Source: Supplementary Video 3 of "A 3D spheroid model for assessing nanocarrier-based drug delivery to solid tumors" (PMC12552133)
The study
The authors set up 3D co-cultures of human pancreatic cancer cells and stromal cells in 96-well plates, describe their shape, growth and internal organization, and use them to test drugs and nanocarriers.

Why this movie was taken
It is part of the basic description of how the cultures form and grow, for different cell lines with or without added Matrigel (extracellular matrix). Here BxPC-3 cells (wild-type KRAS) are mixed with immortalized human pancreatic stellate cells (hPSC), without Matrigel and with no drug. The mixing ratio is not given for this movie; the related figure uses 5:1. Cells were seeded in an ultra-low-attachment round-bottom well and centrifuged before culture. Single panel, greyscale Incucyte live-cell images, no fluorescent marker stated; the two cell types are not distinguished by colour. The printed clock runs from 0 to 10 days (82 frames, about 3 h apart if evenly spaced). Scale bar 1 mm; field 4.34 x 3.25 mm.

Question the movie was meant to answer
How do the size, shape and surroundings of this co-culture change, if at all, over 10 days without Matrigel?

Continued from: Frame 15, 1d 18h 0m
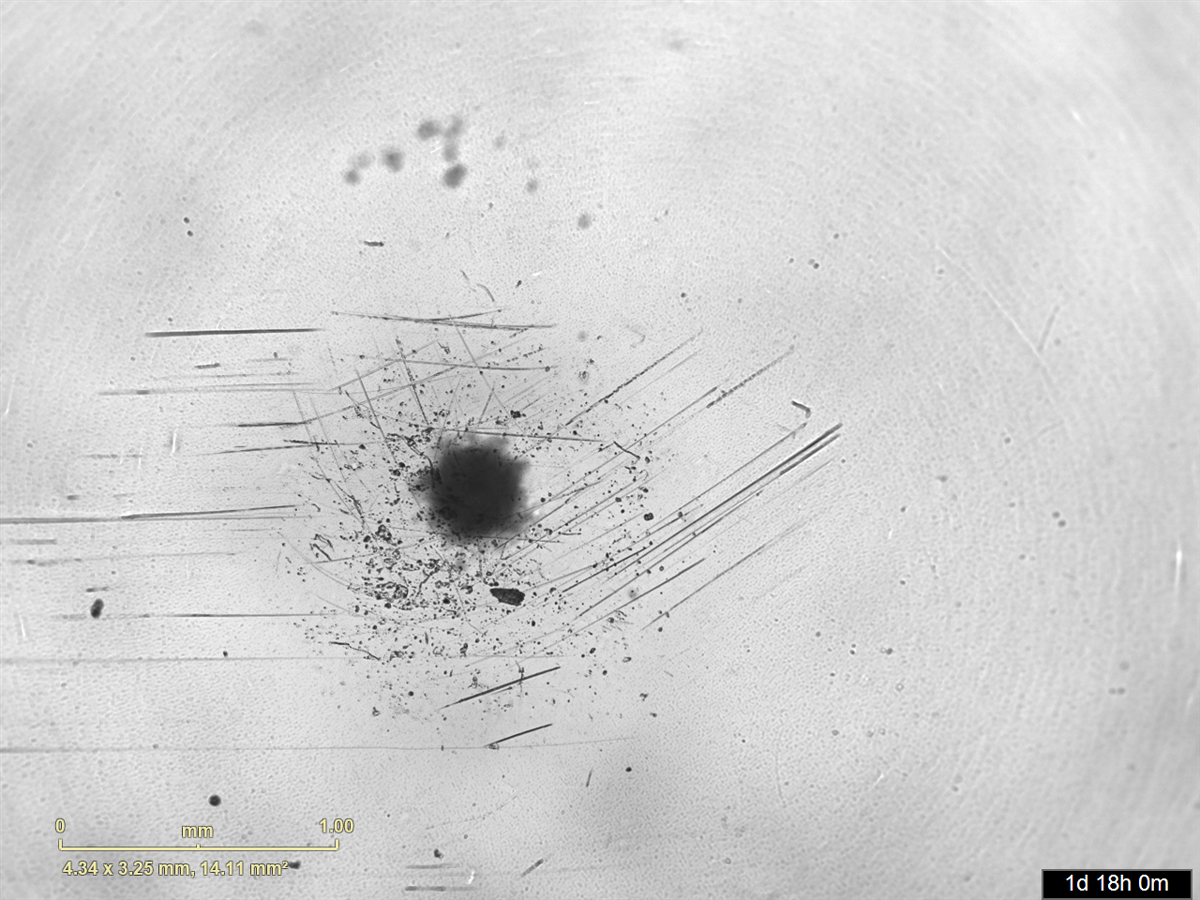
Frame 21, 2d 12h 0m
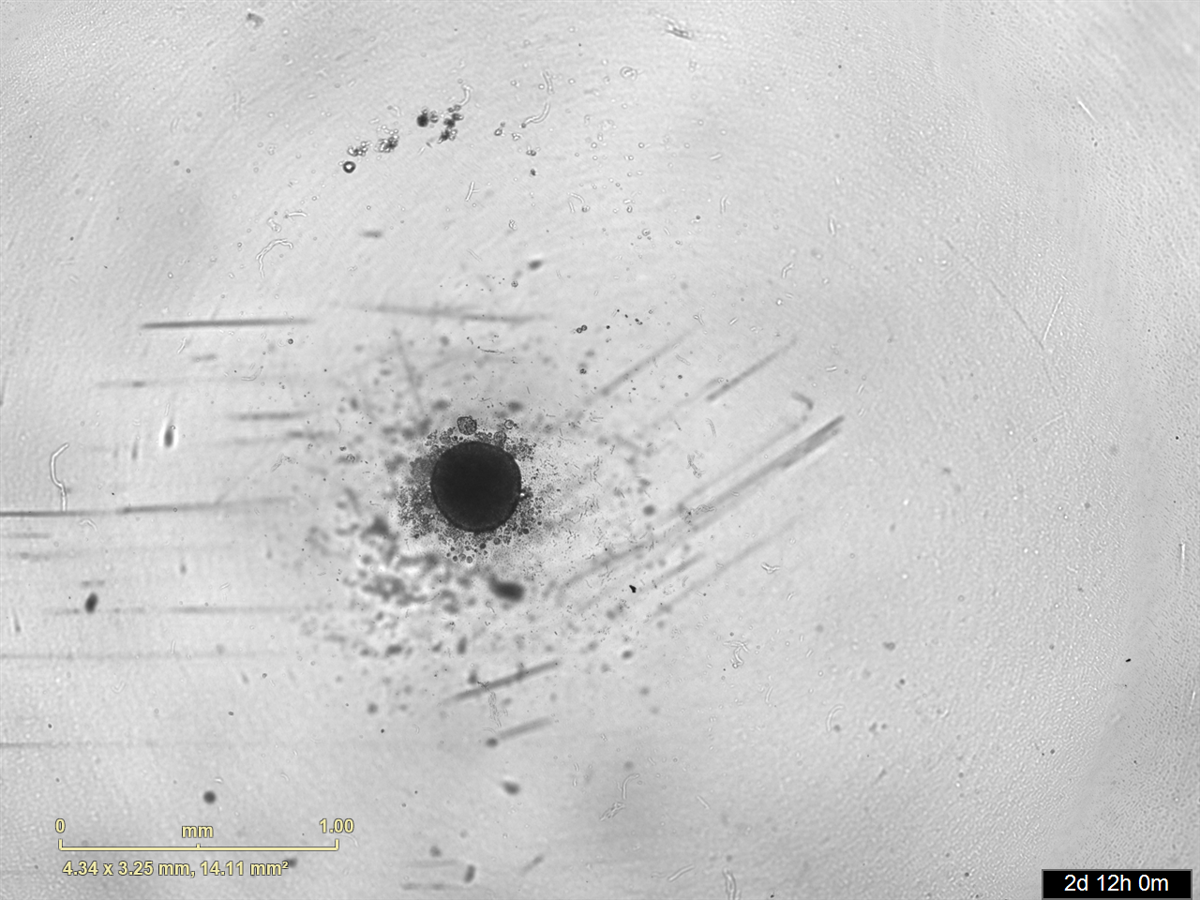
The spheroid has almost stopped compacting, while its outer cells remain a loose, separate fringe. With focus back on the cells, the core is nearly circular, smooth and about 0.33 mm wide, against 0.36 mm in the comparable view at 1d 6h. Most of that loss came before 1d 18h, because the blurred views since then narrow by only 1 or 2%. The cells are probably now so tightly packed that cortical tension and cadherin adhesion can draw them little closer.

The stranded cells are now supplying the fringe. An isolated clump is lost from its place by 1d 21h, another lies between chain and spheroid at 2d 0h, and by 2d 3h that one and one of the chain's larger clumps are gone, just as a new cluster appears beside the spheroid. Sliding downslope is the likely route, so the chain is no longer stationary. That cluster still sits outside the core 9 h later, so docking has not meant fusion. Rounded fringe cells could be weakly adhesive, or dying and excluded; their identity and viability are unresolved.

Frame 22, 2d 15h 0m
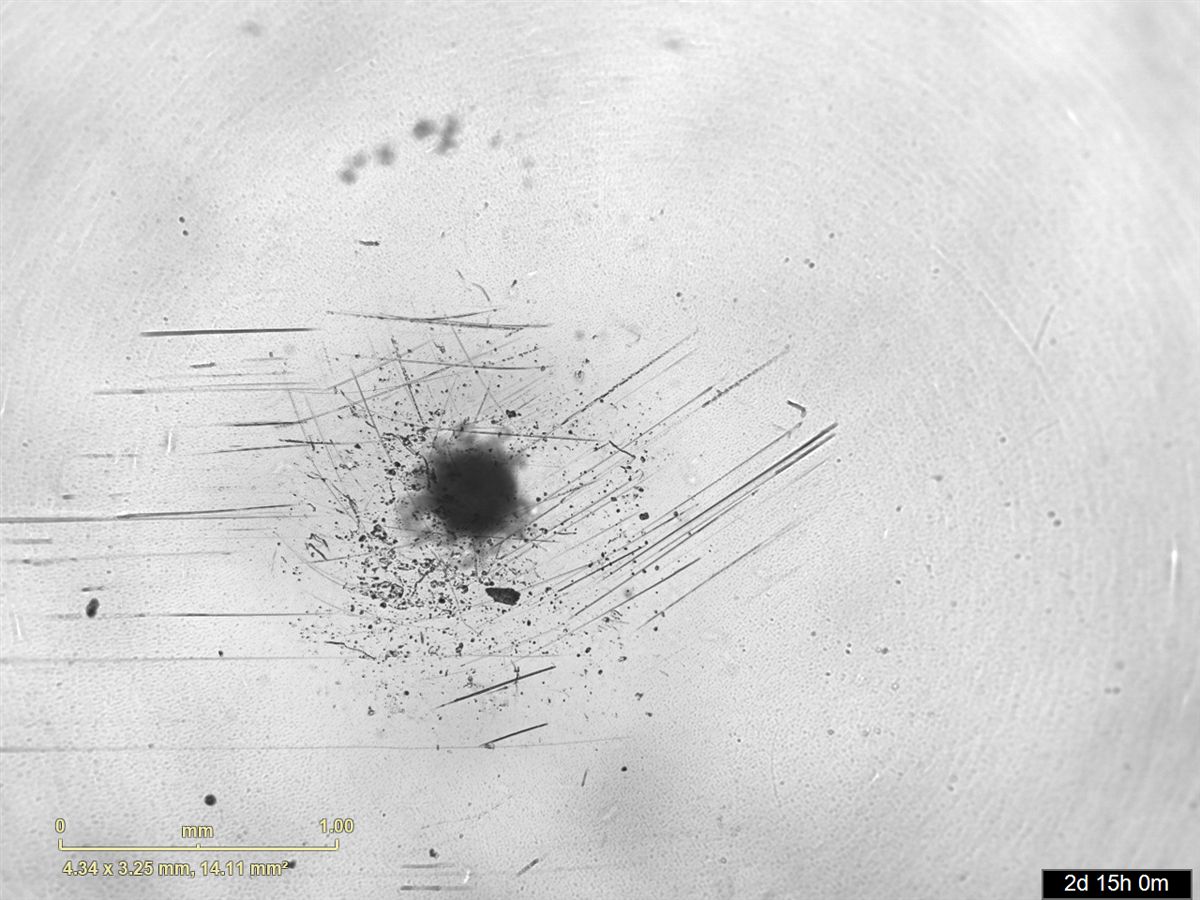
The culture shows no clear biological change over these three hours: the spheroid holds its place and approximate size, and its fringe remains attached or closely apposed. Focus has dropped to the plate, so the softened edge is not loosening, and the many sharp particles now surrounding the body are plate marks already present as blurs at 2d 12h, not newly shed cells. The dark body still fits a core of about 0.33 mm, though neither slight compaction nor slight growth could be detected at this focus.

Blurred lobes persist around the core where the loose cells sat, including near the recently docked cluster. Those cells have therefore neither been fully drawn in nor dispersed, consistent with weaker adhesion outside a cohesive core, although fusion of individual clumps cannot be judged. The remaining stranded clumps keep their spacing and positions once the small image shift is allowed for, so cell delivery down the slope appears intermittent rather than steady.

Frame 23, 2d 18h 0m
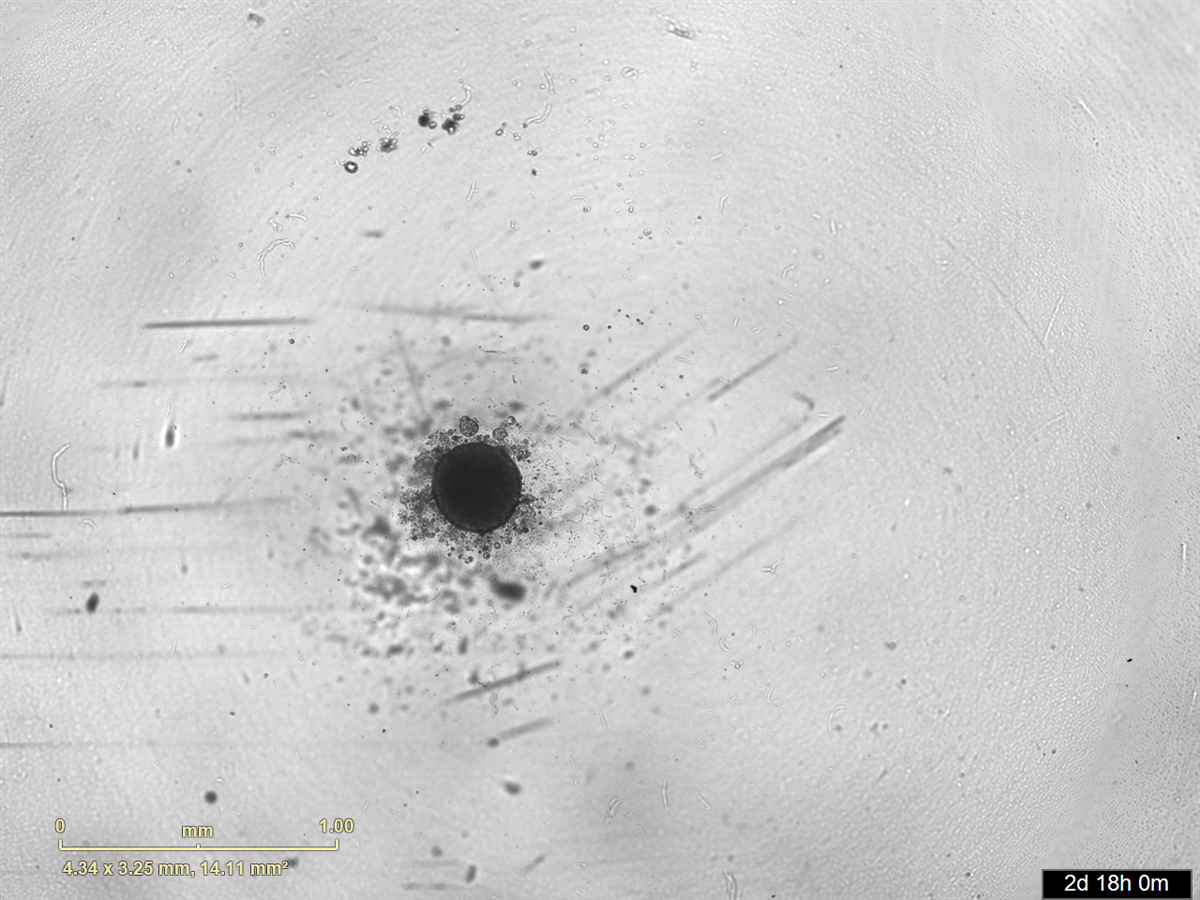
The spheroid changes little now: cells in the core hold a tight, almost perfect circle while the fringe stays outside it. With focus back on the cells, the core measures about 0.32 mm, against 0.33 mm at 2d 12h, a difference too small to count as shrinkage or growth. Its smooth edge fits cortical tension and junctions balanced by the resistance of packed cells. Division could be offset by shedding or further compaction, but neither is resolved.

The fringe is a mixed population. On the side facing the stranded chain, two rounded clumps about 0.05 and 0.07 mm wide keep their own smooth outlines; the larger is probably the cluster that docked by 2d 3h, still unfused some 15 h later. These clumps evidently cohere internally. Elsewhere single rounded cells and fine granules surround the core, the granules spreading farther along one flank. Granules that small suggest fragments of dying cells, though without a viability marker this is a guess. The stranded clumps have not moved.

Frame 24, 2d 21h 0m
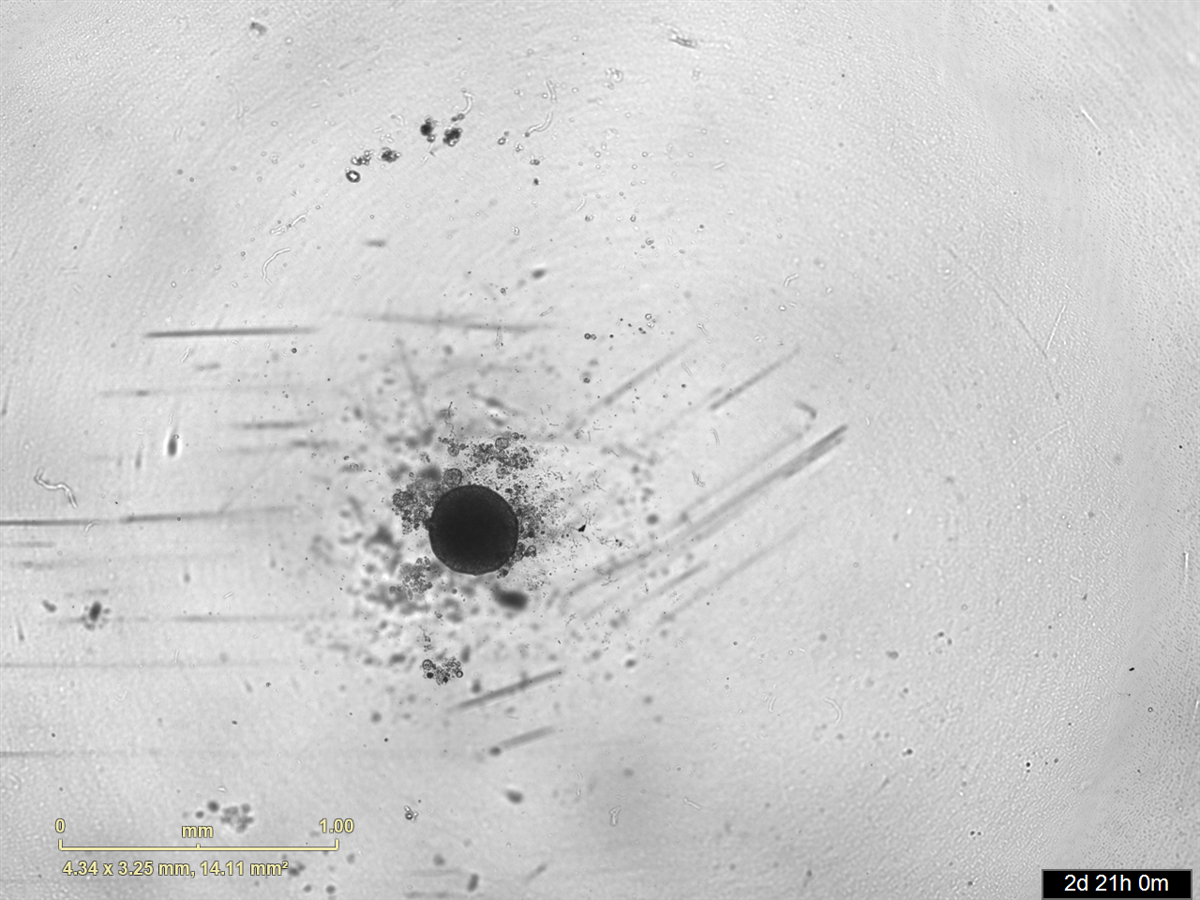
The spheroid has been displaced as one solid body, probably by fluid disturbance such as a medium change or plate handling, and this exposes how weakly most of its fringe was held. After allowing for image shift, the core moves about 0.12 mm away from the stranded chain yet keeps its roughly 0.32 mm width and round outline. Cells inside evidently share bonds strong enough to move together, probably cadherin junctions and matrix.

The fringe breaks into separate rafts. Some cells, apparently including the smaller rounded clump, stay near their former place, while the larger clump seems to have travelled with the core. Much of the opposite border is now bare, and new clusters lie about 0.5 mm and over 1 mm away, possibly stripped fringe. A dark particle shifted in another direction, favouring flow over active migration. The fringe was therefore mostly apposed rather than attached, as I left open earlier. The stranded chain barely moved, so the disturbance was uneven or those clumps are better anchored.

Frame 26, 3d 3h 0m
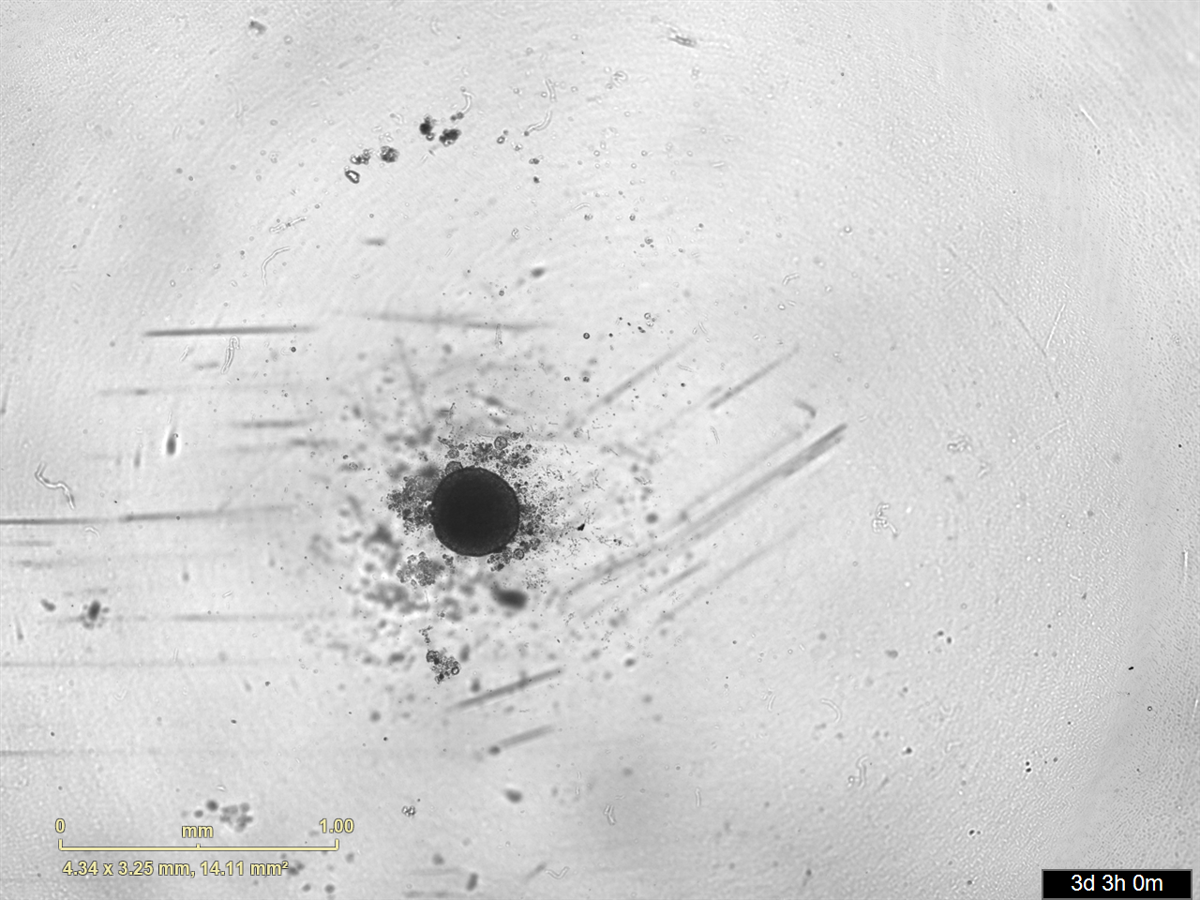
The spheroid is recentring as an intact tissue, creeping back toward the stranded chain after the disturbance. Its core recovers about 0.06 mm, roughly half the earlier displacement, in similar steps across both three-hour periods, while staying round and about 0.32 mm wide. Settling toward the well's low point is likely, but about 10 µm per hour is slow for a body this size, so friction or adhesive contact with nearby cells may restrain it. Cells pulling on their neighbours could also contribute.

The left-behind rafts move much less, so the core is approaching them rather than gathering them in. The rounded clump touching the core lags behind it and now overlaps its edge, which weakens my suggestion that it travels with the core; they are not visibly fused. The cluster detached on the opposite side draws into a tighter group, suggesting its cells can still adhere and contract. Neither growth nor renewed core compaction is evident.

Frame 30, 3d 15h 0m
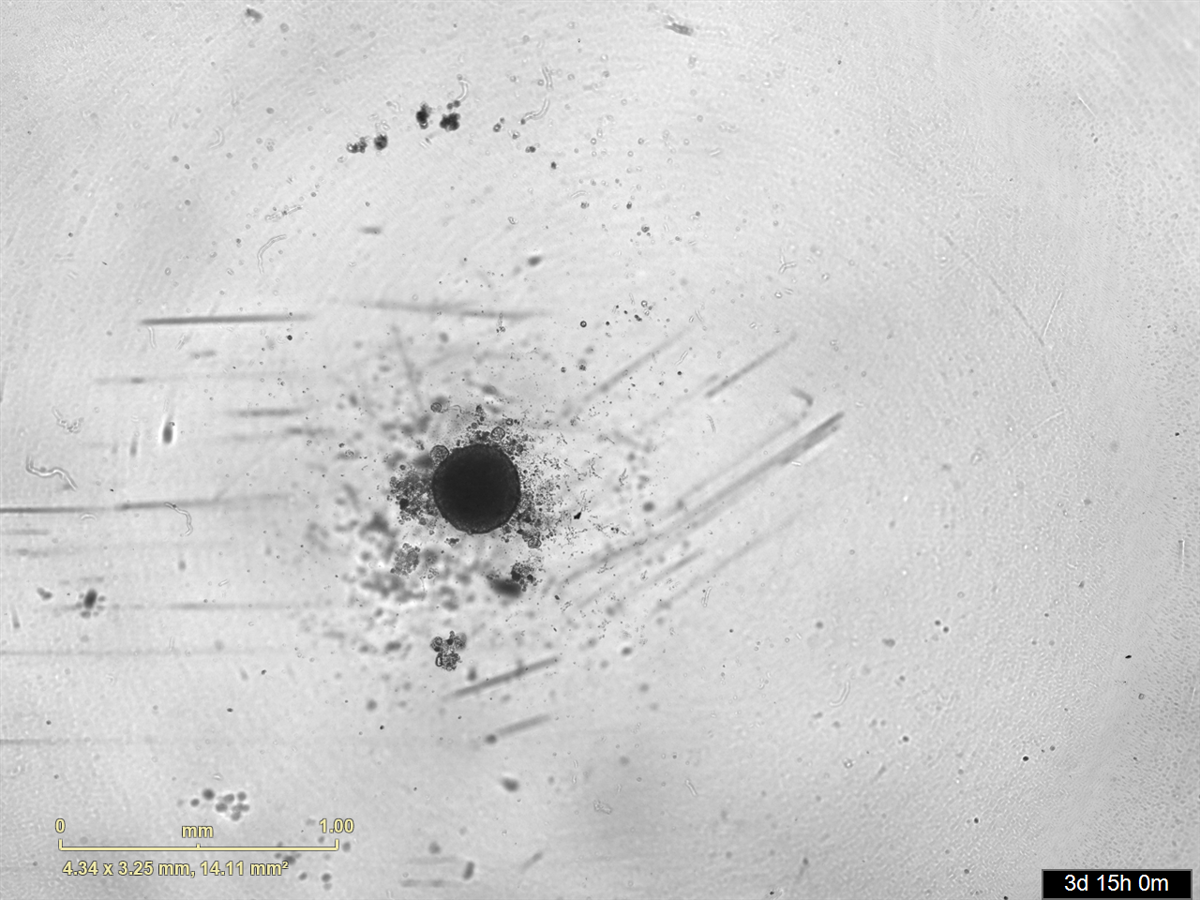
The spheroid has nearly finished recentring and behaves as a cohesive solid body, while its surroundings keep reorganizing. The core regains about 0.05 mm toward the stranded chain, most of it by 3d 9h, recovering much of its displacement. This slowing fits settling toward the well's low point. It remains round and about 0.32 mm wide, so any proliferation still yields no net growth.

A clump is lost from the end of the chain by 3d 6h as a similar one appears nearly 0.9 mm away, short of the spheroid. If they are the same clump, that is too fast for migration and fits sliding, again in an intermittent delivery. After 3d 12h, it shifts closer while a raft on the opposite flank separates from the core, in roughly the same direction, suggesting another mild flow and weak attachment.

The detached far cluster rounds into tight lobes, so at least some excluded cells still cohere, probably through cadherins and cortical tension. The clump touching the core keeps its own outline, so contact has still not produced visible fusion.

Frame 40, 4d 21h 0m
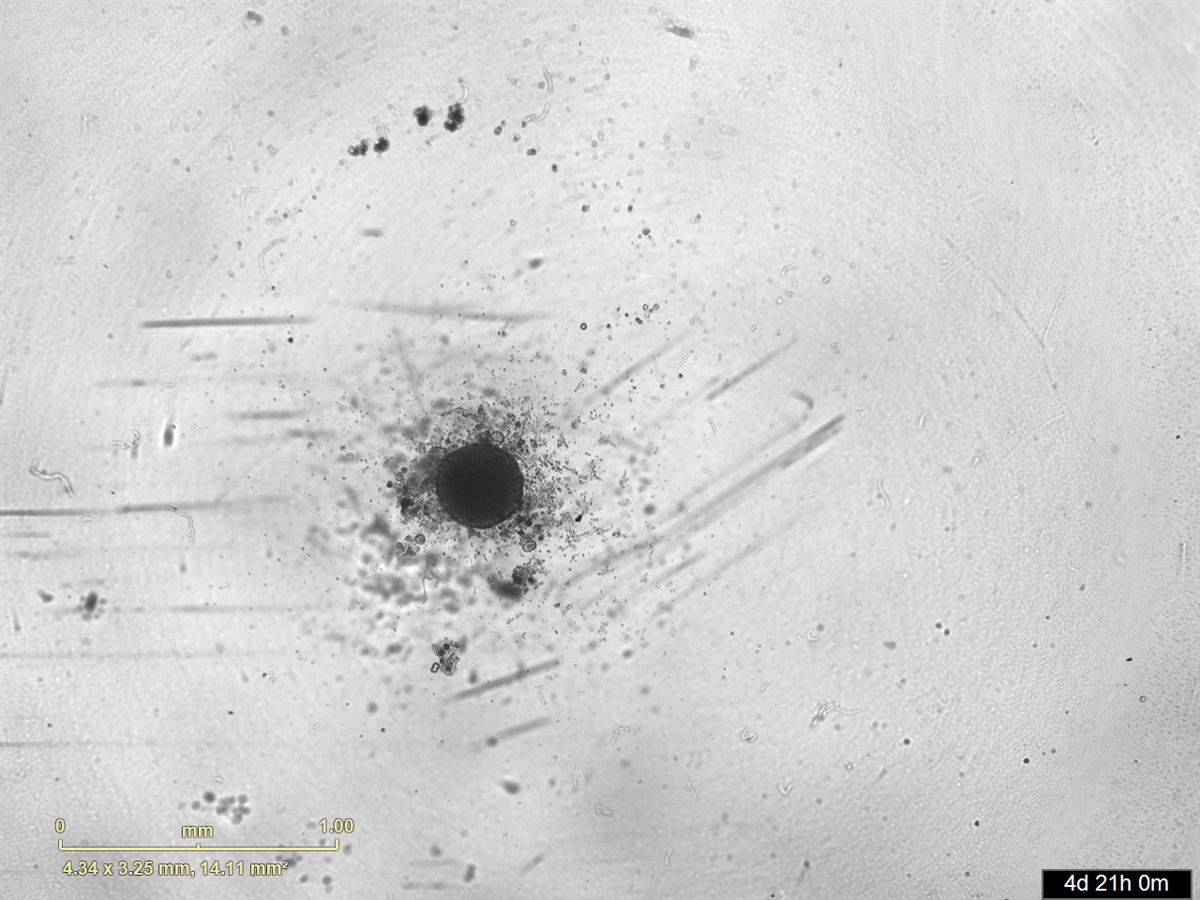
The spheroid now holds a compact core while loose cells and fragments build up around it. The core stays round at about 0.31 mm and ends about 0.02 mm nearer the stranded chain. It is not fixed in place, however: around 4d 9h it moves about 0.03 mm away and is back by 4d 15h, as a body resting loosely in the well would if nudged. After more than a day without enlargement, either division is slow or new cells are being offset by loss or tighter packing.

Fine granules and small rounded cells gradually thicken from patches into a nearly continuous halo, roughly doubling the dark cover beside the core at comparable focus, so the accumulation is probably real. Dying fringe cells breaking up would explain the small granules, and the core may also shed cells; settling of debris down the slope could contribute. No viability marker separates these sources.

Some excluded clumps are also losing integrity: the raft on the core's flank ends as smaller pieces, and the detached far cluster loses its tight lobes. Its earlier rounding therefore did not lead to lasting compaction. The clump touching the core is pale and overlaps its edge, but at 4d 9h its own outline is still clear, so days of contact have not produced visible fusion. The stranded chain largely stays put.

